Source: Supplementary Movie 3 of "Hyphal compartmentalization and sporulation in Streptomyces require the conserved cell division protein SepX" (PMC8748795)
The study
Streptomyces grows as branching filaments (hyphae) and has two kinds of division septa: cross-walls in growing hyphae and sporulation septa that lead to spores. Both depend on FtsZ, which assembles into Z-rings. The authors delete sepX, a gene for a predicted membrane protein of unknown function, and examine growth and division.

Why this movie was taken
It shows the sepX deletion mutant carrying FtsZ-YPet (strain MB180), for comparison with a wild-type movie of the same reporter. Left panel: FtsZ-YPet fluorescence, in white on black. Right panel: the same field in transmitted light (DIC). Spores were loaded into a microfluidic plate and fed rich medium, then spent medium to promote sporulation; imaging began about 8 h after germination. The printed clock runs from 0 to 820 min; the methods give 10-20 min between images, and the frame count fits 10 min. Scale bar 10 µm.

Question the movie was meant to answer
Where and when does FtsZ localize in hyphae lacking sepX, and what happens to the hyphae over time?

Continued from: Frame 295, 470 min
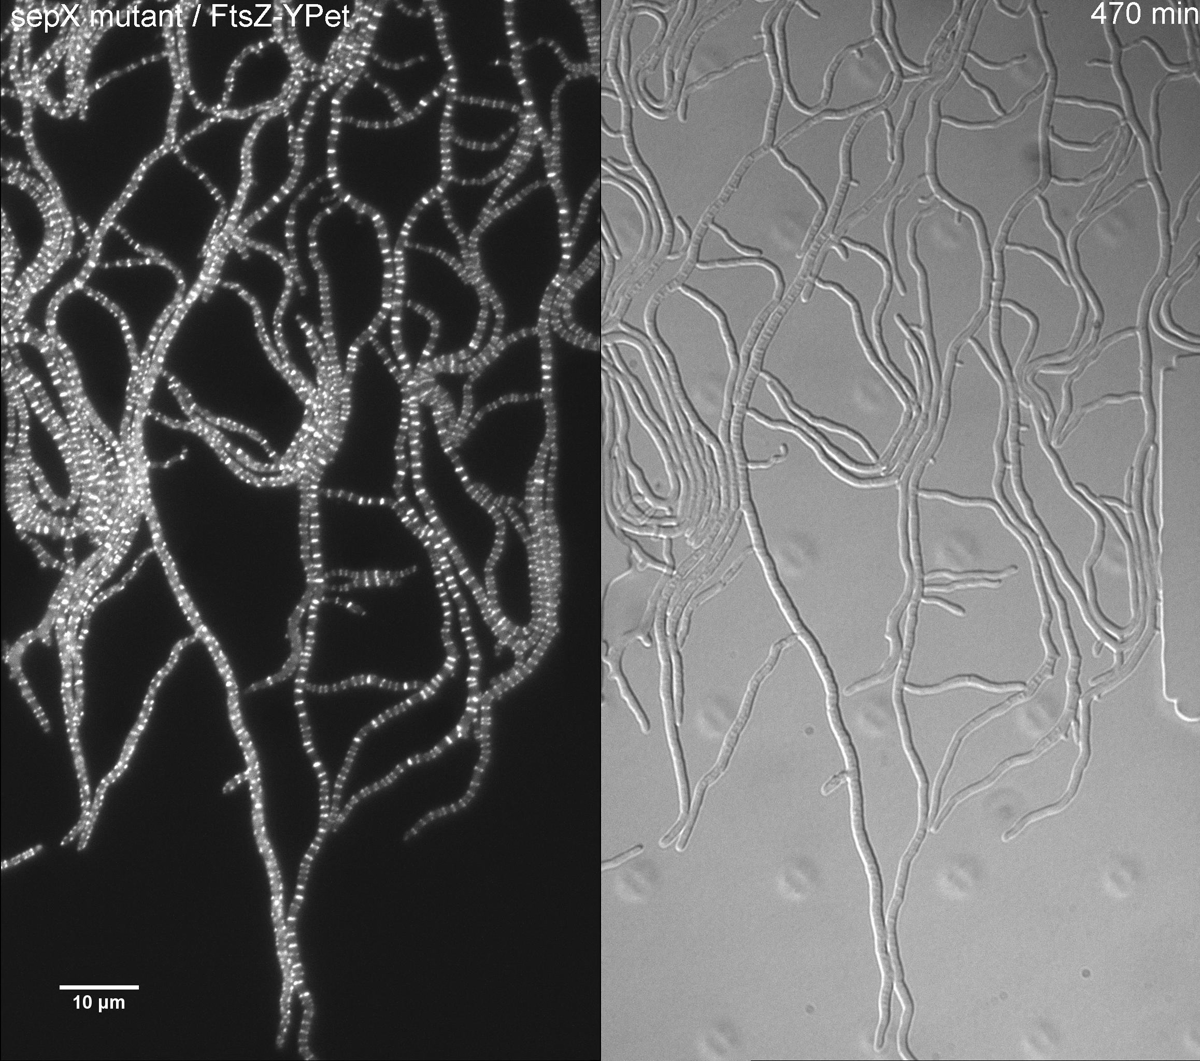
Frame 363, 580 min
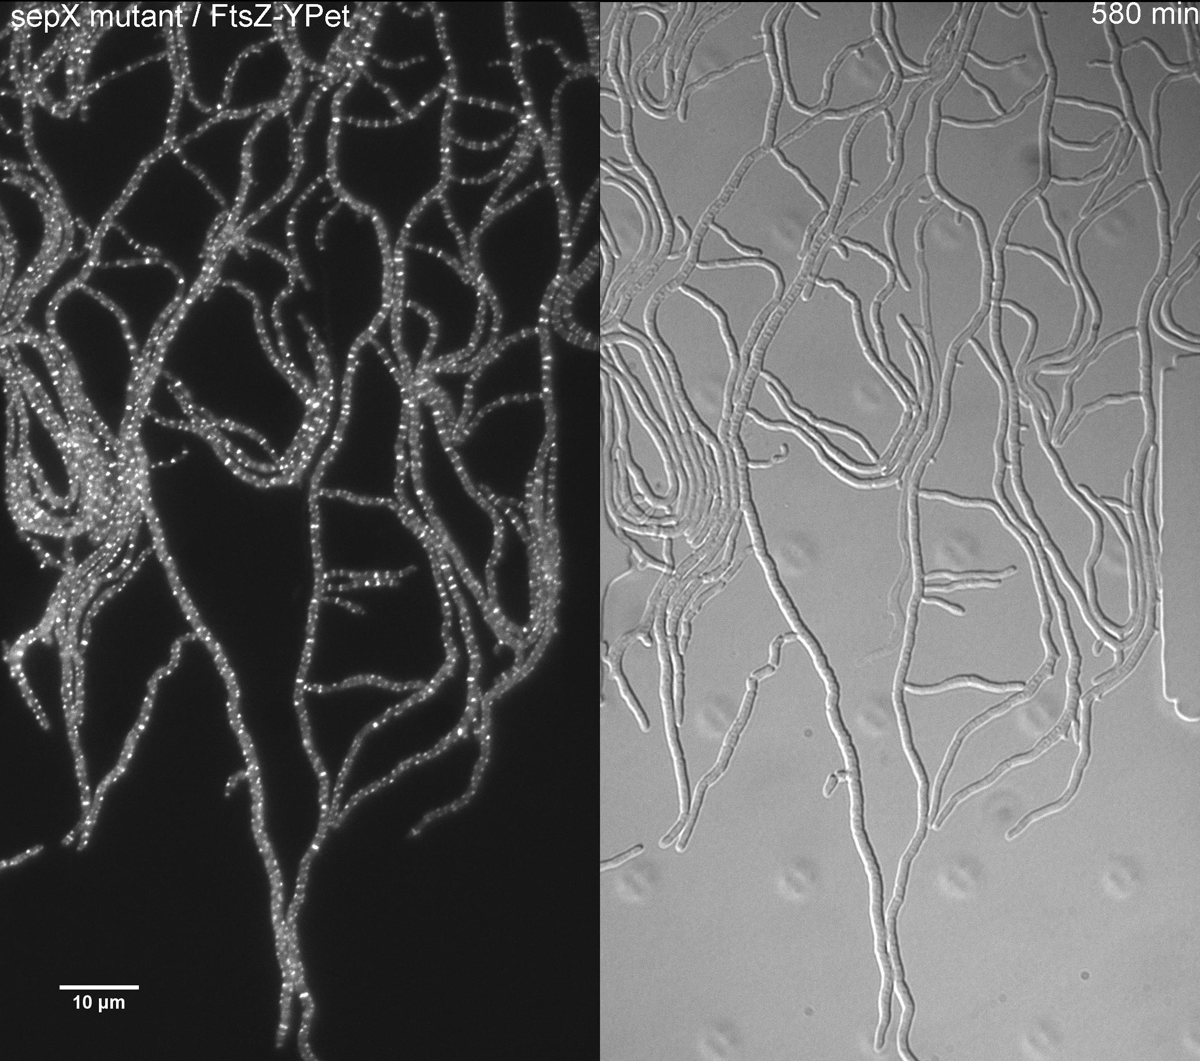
Without SepX, one hypha loses its contents. Between 570 and 580 min, FtsZ-YPet disappears from a roughly 60 µm stretch running beside a central trunk, leaving a flat, low-contrast ghost with a retracted tip, as expected after lysis and loss of turgor. Most of it carried bands and spots beforehand, but its distal part was irregular in outline and mostly diffuse, with few rings. So its rings had probably not sealed compartments. A short segment above keeps its signal and may lie behind a complete septum. In wild-type S. venezuelae, cross-walls confine lysis to small compartments, whereas without FtsZ it runs through nearly the whole mycelium [PMC5680176]. Scarce cross-walls could therefore explain why so much was lost together, though one event cannot show this, and the trigger is unknown. Septum closure, which I inferred at 470 min, needs caution.

Elsewhere, the late hyphae follow the older ones: between about 500 and 580 min their full-width bars narrow to spots. Along part of a late trunk the cytoplasm brightens as the bars fade, as if disassembling rings released their subunits, with or without finished septa. One side branch begins to bend at 520–530 min and is sharply kinked by 560 min, perhaps hinging at septa, but most side walls remain smooth and no spore chains appear.

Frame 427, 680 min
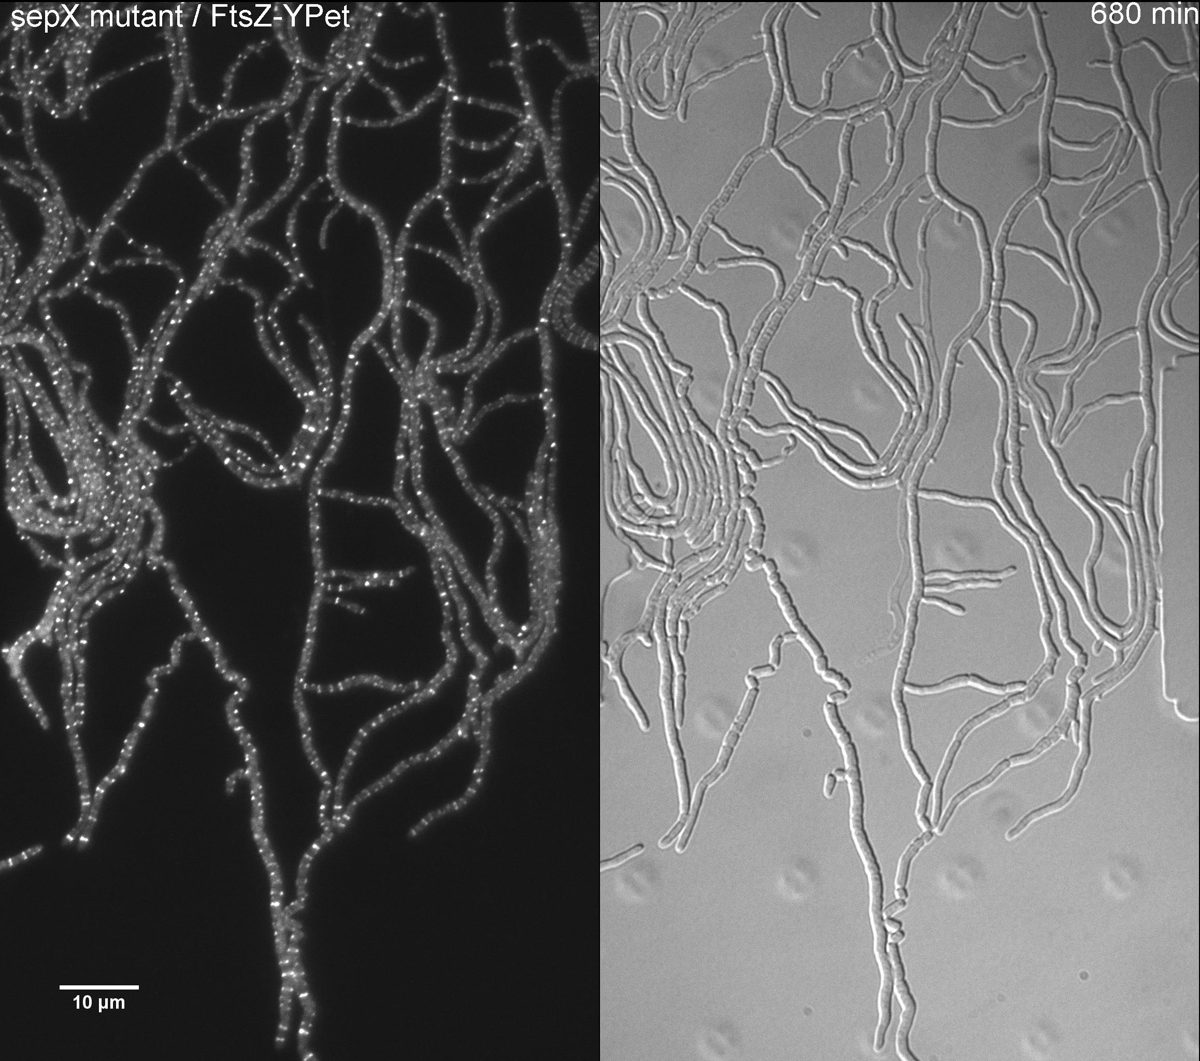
The leading hypha is breaking apart at its septa, the clearest sign yet that rings formed without SepX can complete division. At 590 min its trunk bends sharply at one point. By 610 min the older part near the bundle has become a zigzag, and between 610 and 620 min the neighbouring hypha folds near its distal end. By 680 min, notches outline uneven segments, some short and rounded, others several micrometres long. The abrupt kinks suggest snapping: two daughter walls share a finished septum until the outer wall tears and they swing apart on a hinge.

The segments keep their FtsZ-YPet instead of emptying like the lysed hypha, so septa at these joints are probably sealed. The caution I raised at 580 min therefore does not apply to this trunk. The late neighbour's fold, and a kink in another late hypha by 680 min, show that some late septa finish too. Separation is patchy, however: the leading hypha's distal part and most late hyphae stay largely straight, perhaps because their septa are incomplete or still joined. FtsZ-YPet dims slowly, consistent with ring disassembly, though bleaching may contribute.

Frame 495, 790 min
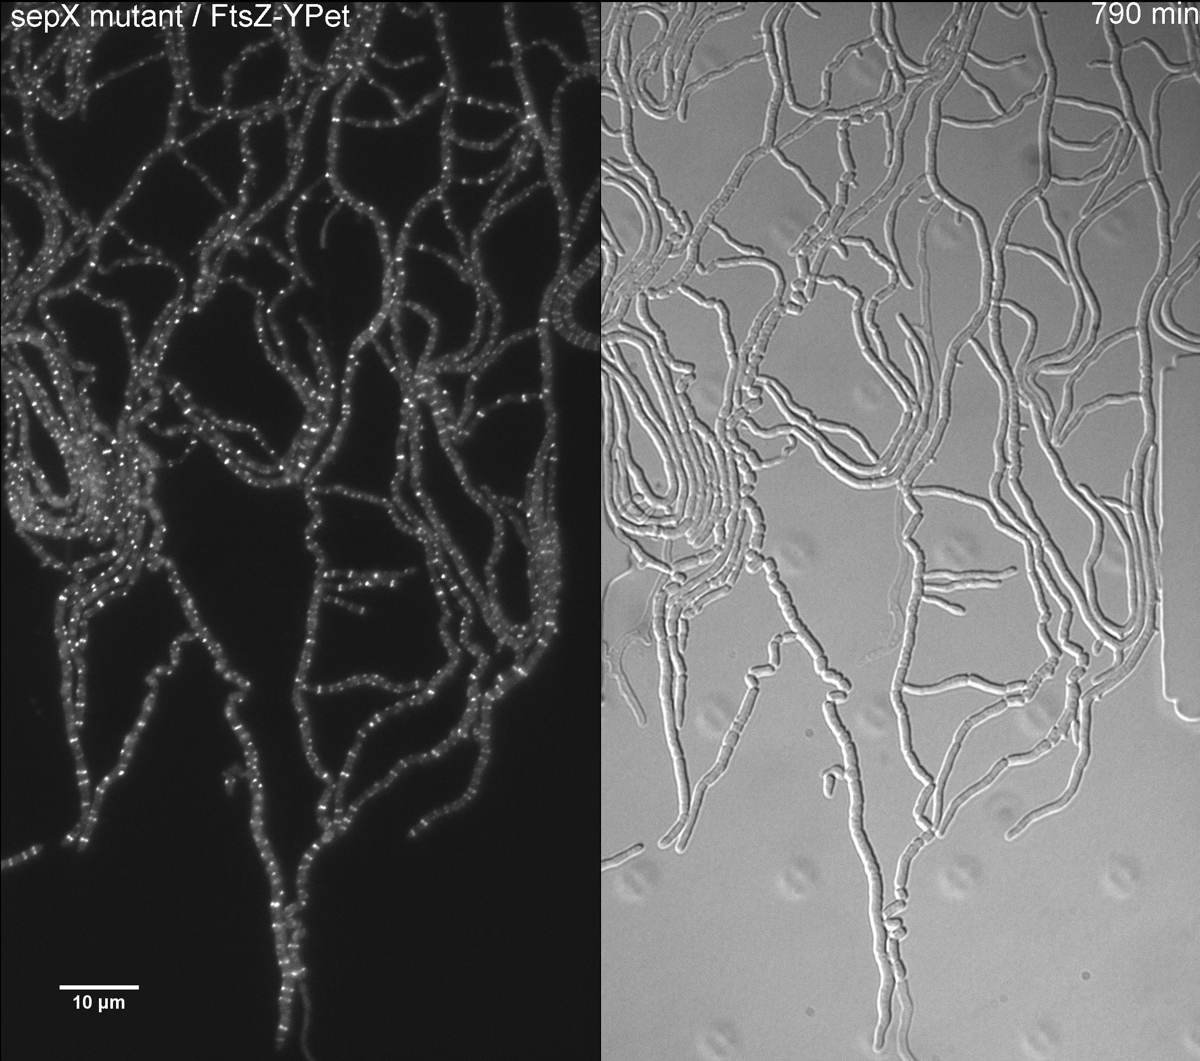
Fragmentation in this mutant continues in both early and late hyphae, but patchily. The upper trunk of the leading hypha, in the bundle beside the coiled mass, long striped with transverse lines, breaks into short, displaced segments between 760 and 770 min. This is about 500 min after ladders appeared there. Late hyphae join in: the straight central trunk suddenly kinks at several joints by 780 min, and others near the far edge separate at further notches. This again fits snapping at finished septa. Segment lengths stay uneven, and the leading hypha's distal trunk remains straight. In the wild-type movie, sporulating hyphae form beaded chains within about 300 min of their ladders.

Lysis also recurs. A hypha below the coiled mass empties between 740 and 750 min, leaving a faint ghost; part of it had stayed diffuse and ring-poor since ladders formed, like the hypha that lysed first. The distal part of the leading hypha's neighbour fails differently. At 710–720 min its spots vanish and it narrows, but an even glow persists and fades, suggesting slower leakage. The loss, at least 10 µm long, stops at a bright full-width band, so a sealed septum there probably contained it. Elsewhere some full-width bars persist, perhaps rings stalled before closure, as overall signal slowly dims.

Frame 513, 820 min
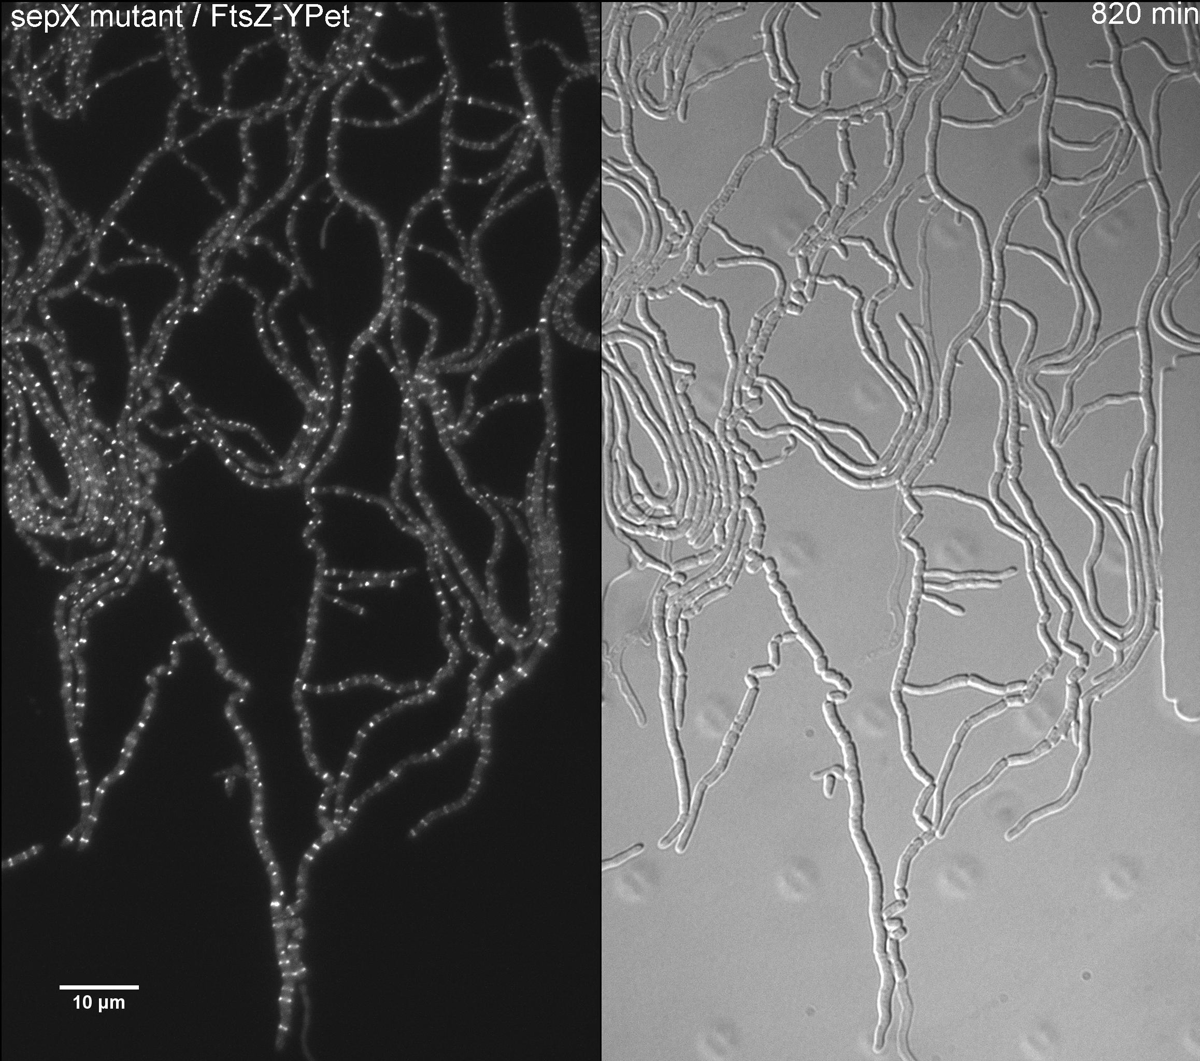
The mutant ends the movie still separating slowly, joint by joint. Between 810 and 820 min, a trunk near the upper edge that had been straight kinks at several points, and a short side-branch fragment on the leading hypha gradually swings outward, as if hinged. Both fit snapping at finished septa. No further hypha empties, and segments already separated keep their FtsZ-YPet, so their septa still seem sealed.

FtsZ-YPet spots and the remaining full-width bars barely change, so these structures are stalled or turning over in place, and many septa may never finish. Many hyphae, mostly late ones, remain straight. Short rounded segments occur, notably beside the coiled mass, but not as long chains of uniform spores.

Over the whole movie, hyphae without SepX grow, branch and build sporulation ladders, but many of their vegetative bands drift, and their division is uneven, incomplete and accompanied by lysis. In the wild-type movie most vegetative rings stay fixed, ladders occupy only some hyphae while others keep their cross-wall rings, and beaded chains form. SepX therefore probably helps to stabilise Z-rings, above all at cross-walls. Loss of cross-walls could also account for the large lysis and the spread of ladders through branches, as proposed for mutants lacking SepH [PMC7968930]. Complementation is still needed to tie these defects to SepX.

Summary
Streptomyces hyphae grow from their tips; FtsZ rings first direct occasional cross-walls, then the many sporulation septa. Without SepX, growth and branching continue: leading tips advance about 0.5 µm/min early on. Vegetative FtsZ-YPet forms patches and isolated bands; from 90–110 min bright bands creep tipward, some for 100 min or more, while a few at branch bases stay put. From 240–280 min, FtsZ-YPet rises and ladders form in the leading hypha and its surroundings; later hyphae follow at 310–320 min, and growth stops as ladders fill each hypha. The older ladders shift at first, then hold position and brighten from 320 to 360 min, when faint transverse lines suggest ingrowing septa. Late ladders thin out into fewer, brighter bars by 470 min. Bars then narrow to spots, from 410 min in older hyphae and 500–580 min in later ones. One side branch kinks by 560 min, and from 590 min trunks break into uneven segments, probably where septa are finished. Others stay straight, and several stretches lose their contents, the first at 570–580 min. No long chains of uniform spores appear by 820 min.

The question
The movie answers this well for localization and outcome. FtsZ-YPet localizes without SepX: as sparse, often mobile bands during growth (90–280 min), then as sporulation ladders (from about 240 min in early hyphae, 310 min in late ones; 280 and 360 min frames). The hyphae then stop growing, fragment slowly and patchily, and sometimes lyse (580, 680 and 820 min frames). Beside it, the wild-type movie of the same reporter shows vegetative rings that mostly stay within 0.5 µm for over an hour, ladders confined to some hyphae, and beaded chains within about 300 min of ladder onset. This points to a defect in fixing Z-rings, especially at cross-walls. It does not prove that cross-walls are missing, because neither membrane nor wall is labelled, and it compares one field per strain without complementation. Both strains carry FtsZ-YPet, so an effect of the fusion combined with sepX loss remains possible.

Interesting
1. Vegetative bands travel tipward at about 0.15–0.35 µm/min past fixed branch bases and slow as growth ends, whereas mature sporulation rings stay put. The bands may be poorly anchored and carried by cytoplasm, or may treadmill. I am confident of the movement, not the cause. Faster imaging with bleached marks on the bands, beside a tracer for cytoplasmic flow, would separate these.

2. Neighbouring hyphae in shared medium begin ladders about an hour apart, while trunks and their branches switch together. Continuous cytoplasm may spread the developmental state; a mutant lacking SepH, with few cross-walls, also forms branched ladders [PMC7968930]. The timing is clear; the explanation is a guess. Photoactivating a soluble protein, alongside a sporulation-promoter reporter, would test whether compartment boundaries match switching boundaries.

3. Lysis empties about 60 µm of one hypha despite its bands, while one later loss stops at a bright full-width band. Two of the three lysing hyphae had long carried irregular, ring-poor stretches. In S. venezuelae, FtsZ-dependent cross-walls confine lysis [PMC5680176], so here few septa may be sealed. I am moderately confident. Membrane and wall dyes, or laser puncture of single hyphae, would show which septa hold.

